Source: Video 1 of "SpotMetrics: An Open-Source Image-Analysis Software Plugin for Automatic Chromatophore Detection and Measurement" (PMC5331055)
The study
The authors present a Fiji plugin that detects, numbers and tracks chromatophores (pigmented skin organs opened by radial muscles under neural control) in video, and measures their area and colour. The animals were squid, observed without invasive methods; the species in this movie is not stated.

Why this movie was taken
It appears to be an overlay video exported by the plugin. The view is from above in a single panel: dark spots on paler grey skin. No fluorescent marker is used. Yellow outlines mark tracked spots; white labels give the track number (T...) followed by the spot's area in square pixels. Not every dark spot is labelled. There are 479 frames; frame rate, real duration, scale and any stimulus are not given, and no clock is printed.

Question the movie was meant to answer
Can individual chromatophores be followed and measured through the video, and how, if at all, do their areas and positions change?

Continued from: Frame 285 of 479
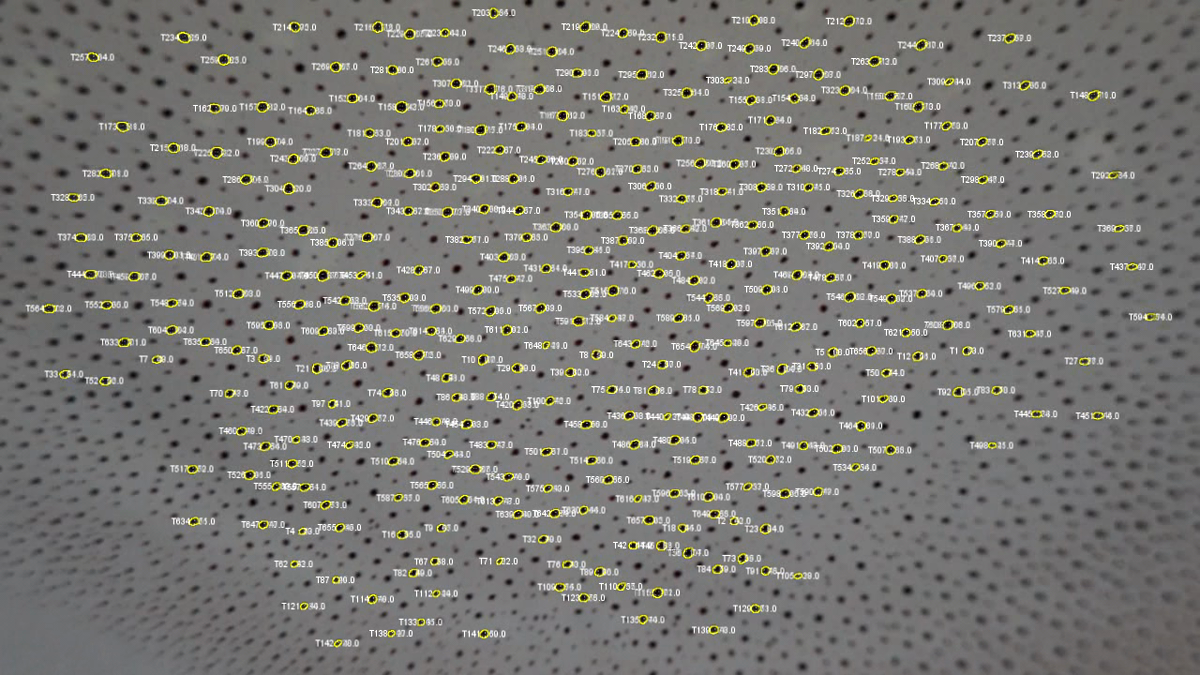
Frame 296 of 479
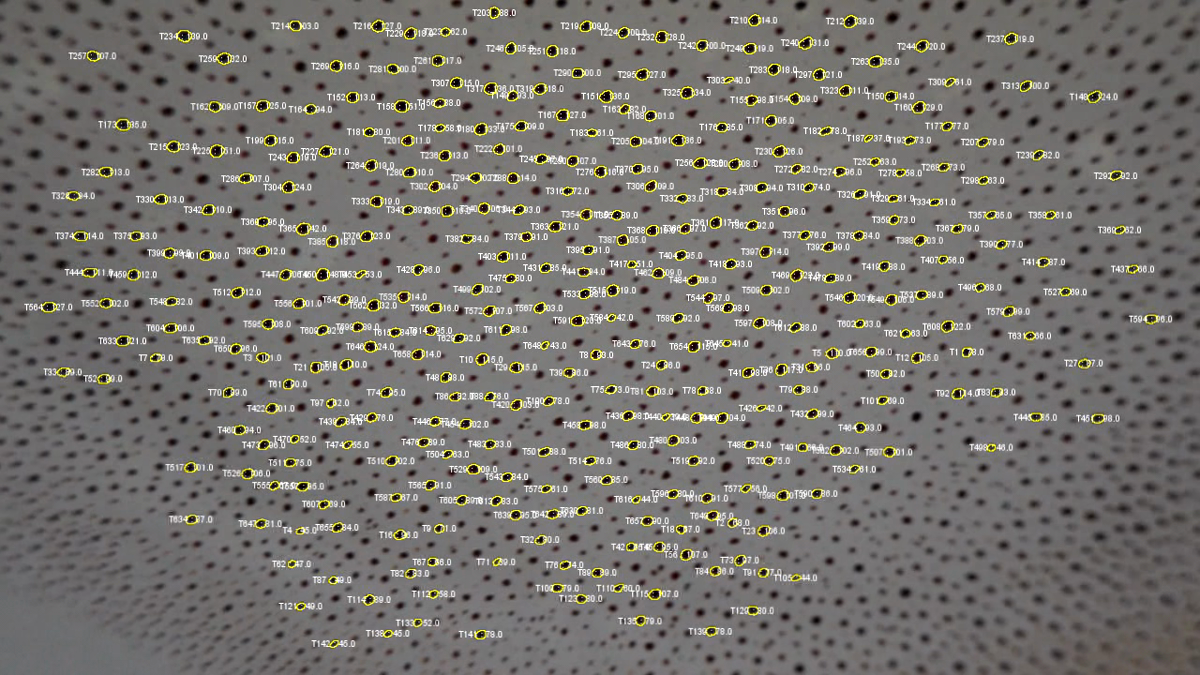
The squid keeps driving its chromatophores open, and they now approach the widest state so far. T507 goes from about 85 to 101 square pixels, T451 from about 46 through 74 to 98, and T579 from about 51 through 85 to 99. Radial muscles are probably still shortening against the sacs' elastic recoil under sustained motor firing, but for T507 and T579 the latest gain is smaller than the one before, as expected when muscle pull and recoil come closer to balance.

The areas move in steps because the recorded images are about 17 ms apart, while untracked organs show one continuous rise, so there is no sign of separate bursts of firing. T498, earlier a weak responder, reaches 46 from about 25, which favours wide recruitment with unequal gain over a silent subset. The inequality is not just a matter of viewing angle: T453 reaches only 53 while T450 beside it reaches 148.

Small organs between the larger ones also become more distinct, some with a reddish pigment. No front crosses the skin, spacing is essentially unchanged, and pale skin still separates the organs, so expansion remains partial.

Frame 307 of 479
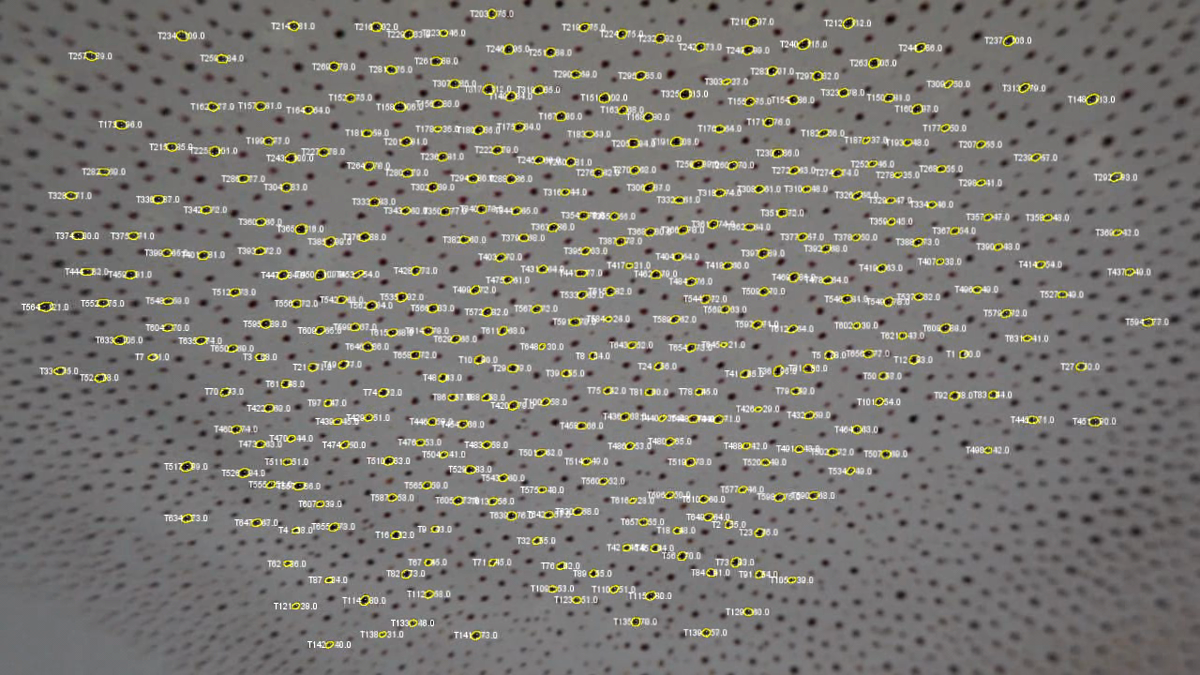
The squid has begun to close its chromatophores, almost as soon as they reached full opening, so the shared command is probably weakening. As motor firing drops, the radial muscles should relax and let each sac's stretched elastic wall pull the pigment back in. T507 falls from 101 to 69 square pixels, T464 from 93 to 63, T579 from 99 to 72 and T527 from 69 to 49. Untracked organs also shrink and lighten, most of them turning in the same 17 ms step, leaving more pale skin between them. The organs keep their spacing apart from a small shared shift, so the skin is not contracting.

Closure is incomplete: the organs remain far above rest, which fits either residual muscle tone or recoil still under way. Decline is also unequal. T451 goes only from 98 to 90 and T517, on the opposite side of the patch, from 101 to 99, while T453, which had opened little, stays near 54. Nothing forms a clear front, so this does not establish a travelling wave of relaxation; muscles may simply relax at different rates.

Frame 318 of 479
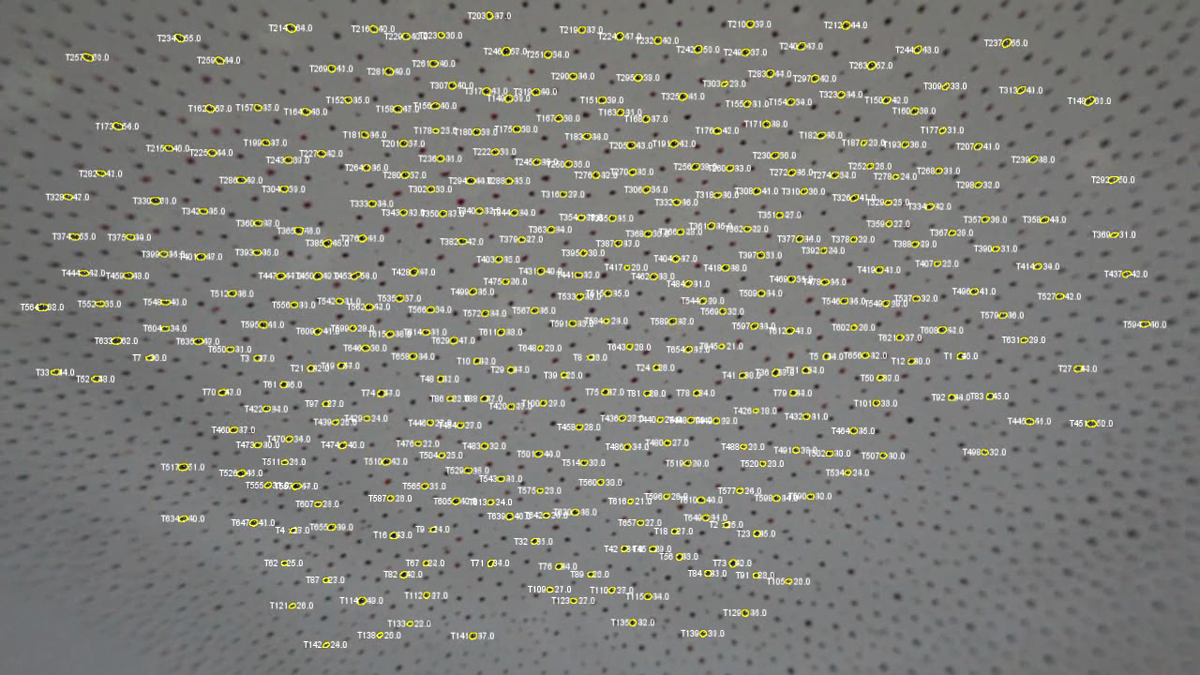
The squid's chromatophores have largely closed, so the opening command has probably dropped to a low level and elastic recoil of the sacs now dominates. T507 falls from 69 to 40 and then 30 square pixels, and T464 from 63 to 46 to 35, but both are still above their resting values of about 20 and 25. Untracked organs follow the same course, losing about half of their added darkness within roughly 30 ms of the peak and keeping about a quarter of it near the end of this interval.

T451, which had barely declined before, now drops from 90 to 72 to about 50. It was therefore late rather than held open, perhaps from slower muscle relaxation or an outline that lagged on oblique skin. T428 reads about 47 and T498 about 32, against 33 and 20 at rest, so closure is not complete. T453 still has not shrunk. Organs with redder pigment lag on average behind the darker ones, which could reflect a different pigment class or muscle set. The organs keep their spacing apart from a small shared shift, so the paling comes from the sacs themselves, not from skin movement.

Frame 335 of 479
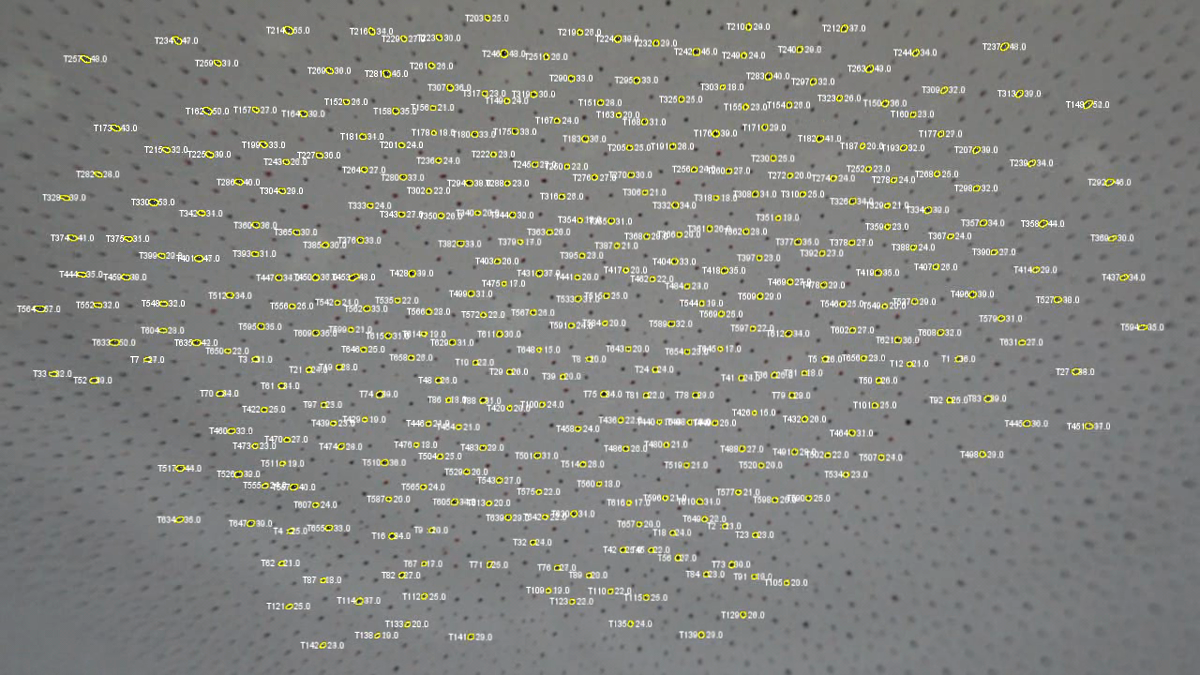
The squid is completing closure slowly, and its sacs are settling toward their resting size without yet reaching it. The large losses have given way to small ones: T507 goes from 30 to 27 to 24 square pixels, and T464 from 35 to 32 to 31, still a little above their levels before the opening. T451, the late closer, keeps declining from 50 to 44 to 37, so its lag was a delay and not a maintained contraction. T453, which had stayed at its widest, now falls too, from 58 to about 48.

This slowing fits elastic recoil losing force as the sacs shrink, although a last fading of motor drive would look similar. Untracked organs also grow smaller and fainter, but most are still measurably darker than at rest, keeping about a tenth of their added pigment spread. T498, at 29, and T428, at about 39, likewise remain above their resting 20 and 33, so the residue is shared by many organs rather than being scatter in one or two. No organ reopens, and spacing is unchanged apart from a small shared shift.

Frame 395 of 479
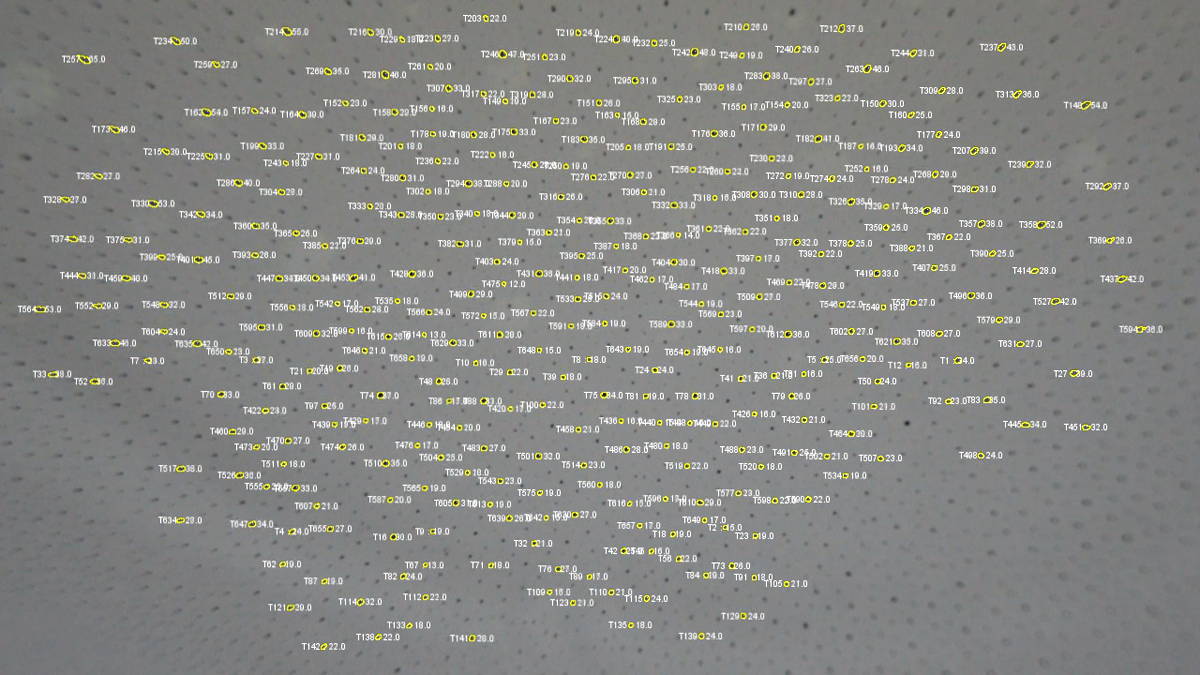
The squid has almost finished closing its chromatophores, and the skin is close to its pale resting state. Small losses continue: T556 goes from about 25 to 19 square pixels, T243 from 26 to 18 and T562 from 33 to 27. Many organs then waver by a few square pixels, but the untracked ones go on fading slowly, from about a tenth to a few percent of their added darkness, so a faint tail of the closure lasts through this interval, about an eighth of a second. The field is also brightening slightly, so a change in light or focus may contribute to what remains.

T498 falls from 29 to 24 and T451, the late closer, reaches 32, while T428, at 36, is slightly above its earlier 33, within scatter. Larger organs toward one side, such as T330 and T162, hold steady near 53. The approach to the starting areas suggests a transient motor command, with elastic recoil restoring each sac. The organs' spacing is preserved.

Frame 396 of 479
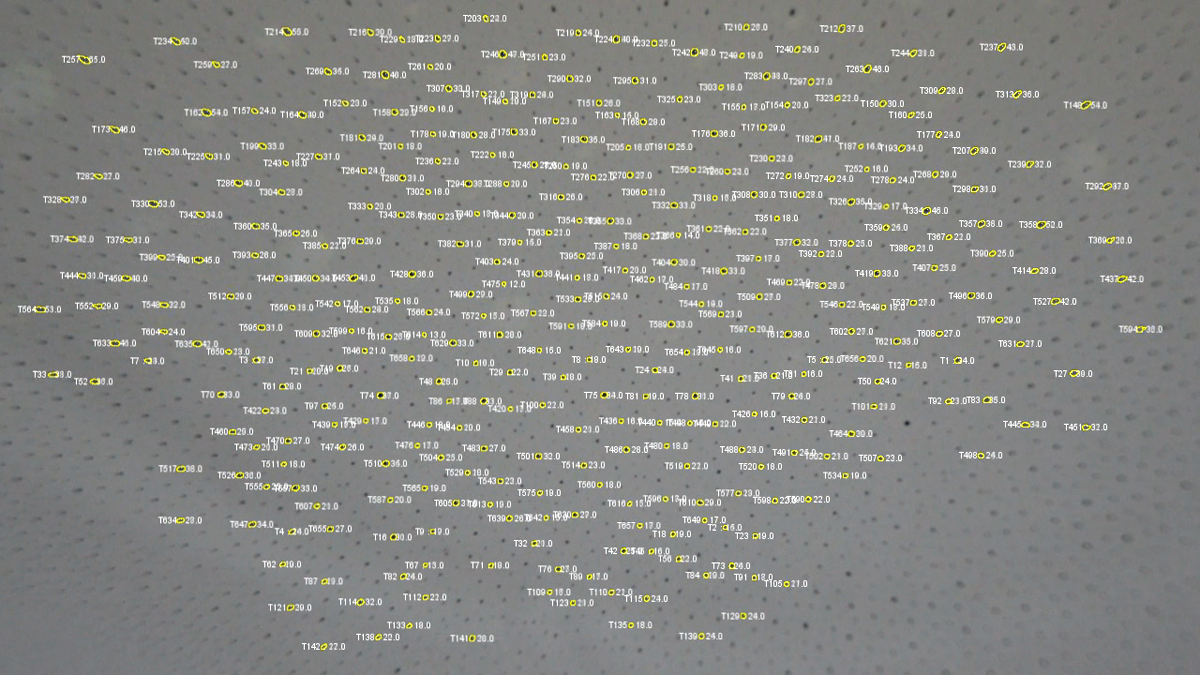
The squid's chromatophores stay closed across this single frame, and no organ visibly opens or shrinks. T428 remains at 36 square pixels, T453 at 41, T74 at 37 and T330 at 53, and every organ keeps its place.

That constancy says little about the muscles, because both frames are blends between the same two recorded images, themselves only about 17 ms apart; the slight change in crispness and skin texture comes from that blending. Nothing suggests a new motor command, and the sacs are probably still close to their elastic resting size.

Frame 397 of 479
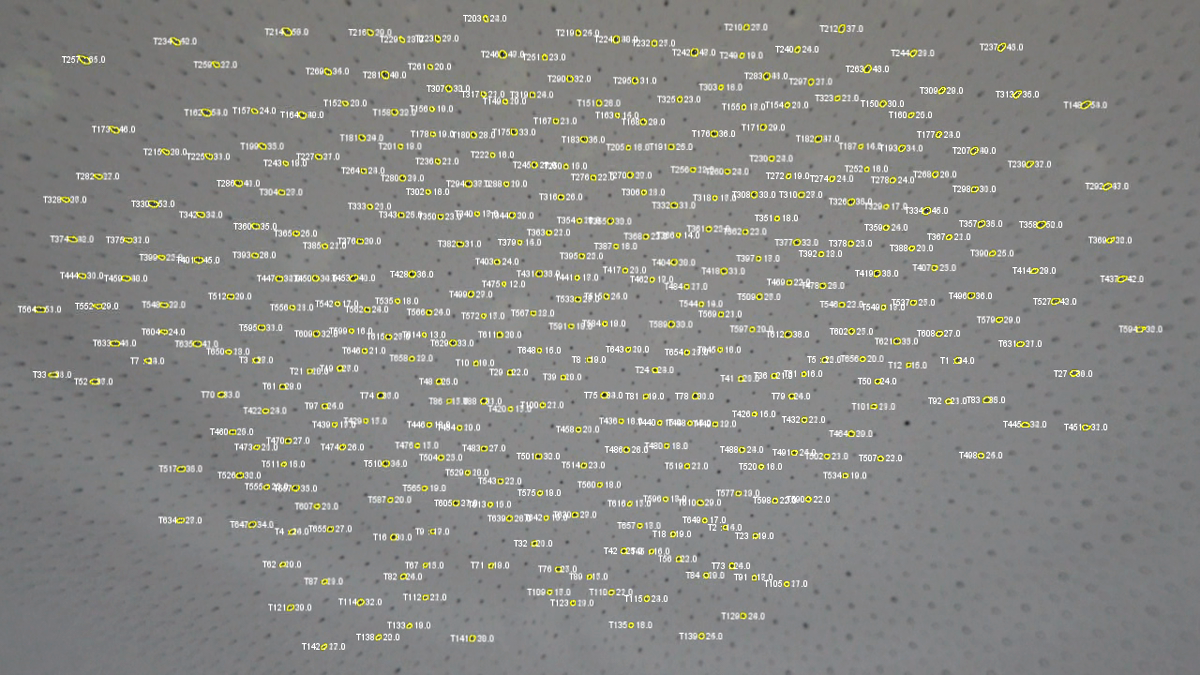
The squid's chromatophores remain closed, and nothing here suggests a new motor command. The printed areas now switch to those of the next recorded image, about 17 ms later, and differ slightly in both directions: T517 goes from 38 to about 36 square pixels and T142 from 22 to about 17, while T214 rises from 55 to about 59. T647, T470 and T114 stay at 34, 27 and 32. Radial muscles pulling or relaxing under a shared command should shift many organs the same way, as they did during the earlier opening and closure, so this is more likely scatter in the detected edges.

Untracked dots do not broaden, and the organs keep their spacing, so the skin is still too. Elastic recoil probably continues to hold the sacs small.

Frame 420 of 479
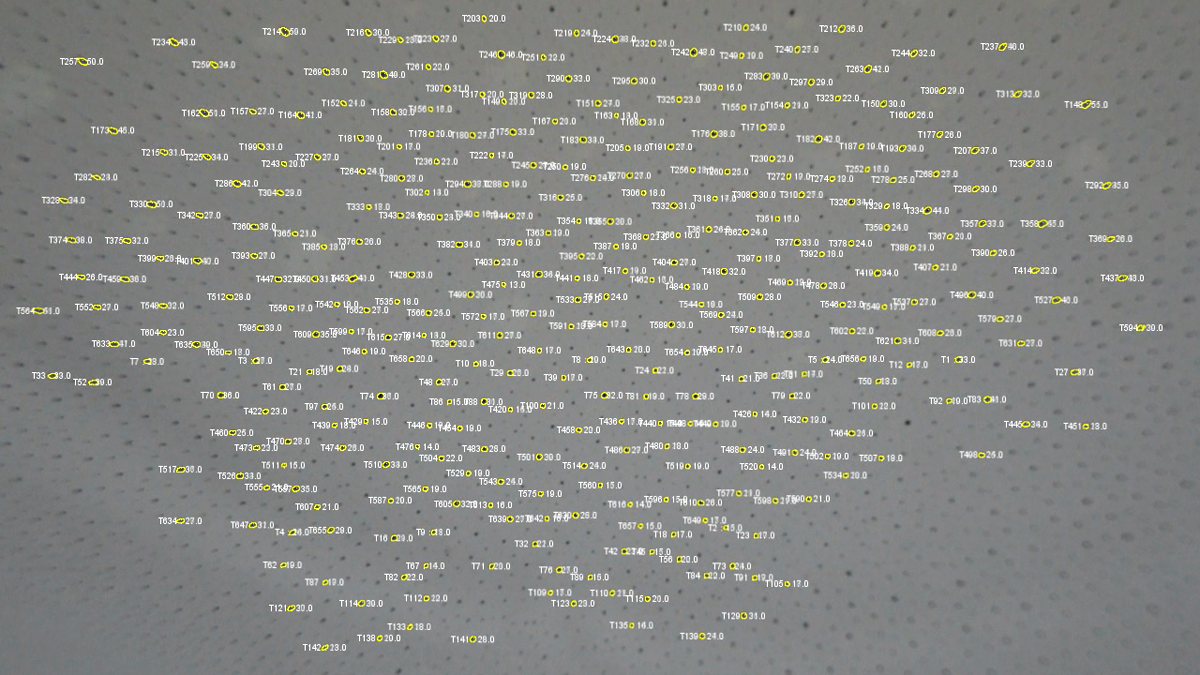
The squid keeps its chromatophores closed and its skin pale, so the motor command that opened them has not returned. Areas move only by a few square pixels, in both directions: T76 dips from 27 to 25 and returns to 27, T74 stays at 36 to 37, and T75 goes from 34 to 32. T142 recovers from 17 to about 23, which supports reading its earlier drop as edge scatter. T428 slips from 36 to 33, its value before the main opening, so there is no longer reason to suspect residual muscle tone in it.

T451, the late closer, now reads about 18, down from about 32. Its sac may still be recoiling slowly, but nearby T498 barely changes (26 to 25), and the outline of an organ on this oblique, softly imaged edge is unreliable. Spacing is preserved, so the skin is still too. Elastic recoil against little motor drive probably maintains this rest state.

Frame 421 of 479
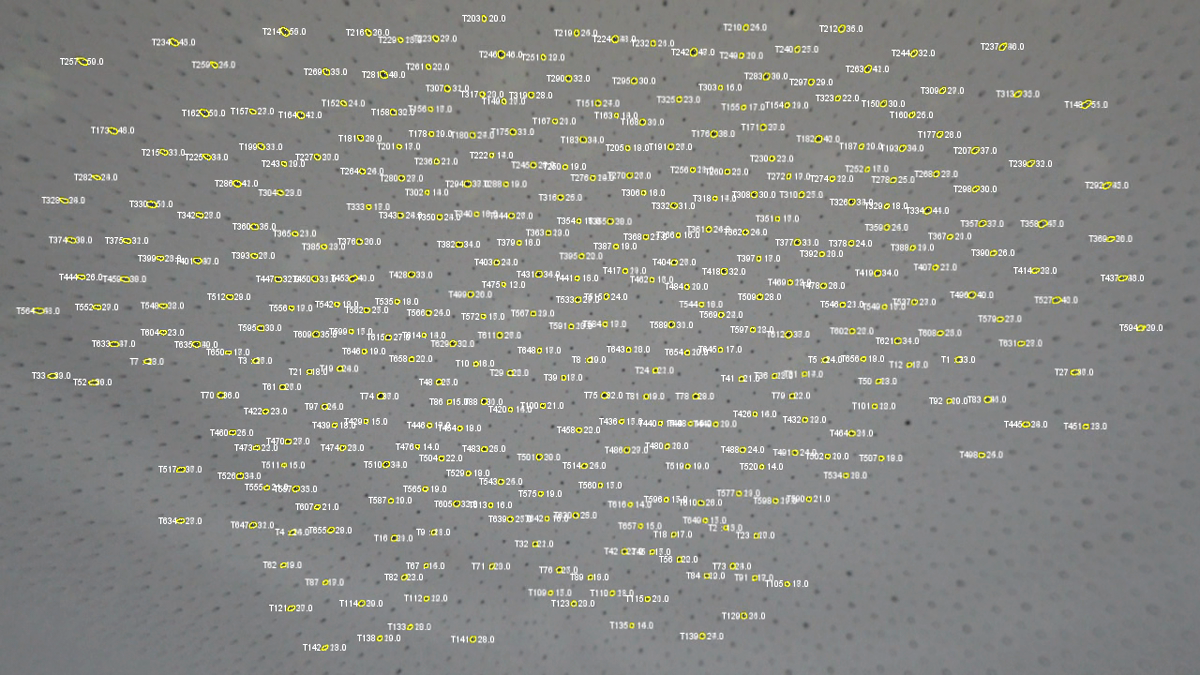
The squid's chromatophores stay closed, with no sign that the motor command has returned. These two frames sit midway between two recorded images about 17 ms apart, so the numbers are changing over from one to the other. They move in both directions among neighbours on the same side: T537 goes from 27 to about 23 square pixels and T101 from 22 to about 18, while T621 rises from about 31 to 34 and T419 and T496 hold at 34 and 40. A shared pull or release of the radial muscles should shift these organs the same way, so edge scatter is the likelier cause.

T451 rises from about 18 to 23, which weakens my suggestion that its sac was still slowly recoiling; its low reading was probably at least partly an unstable outline. Untracked organs do not broaden. The organs keep their spacing, so the skin is still, and elastic recoil probably continues to hold the sacs small.

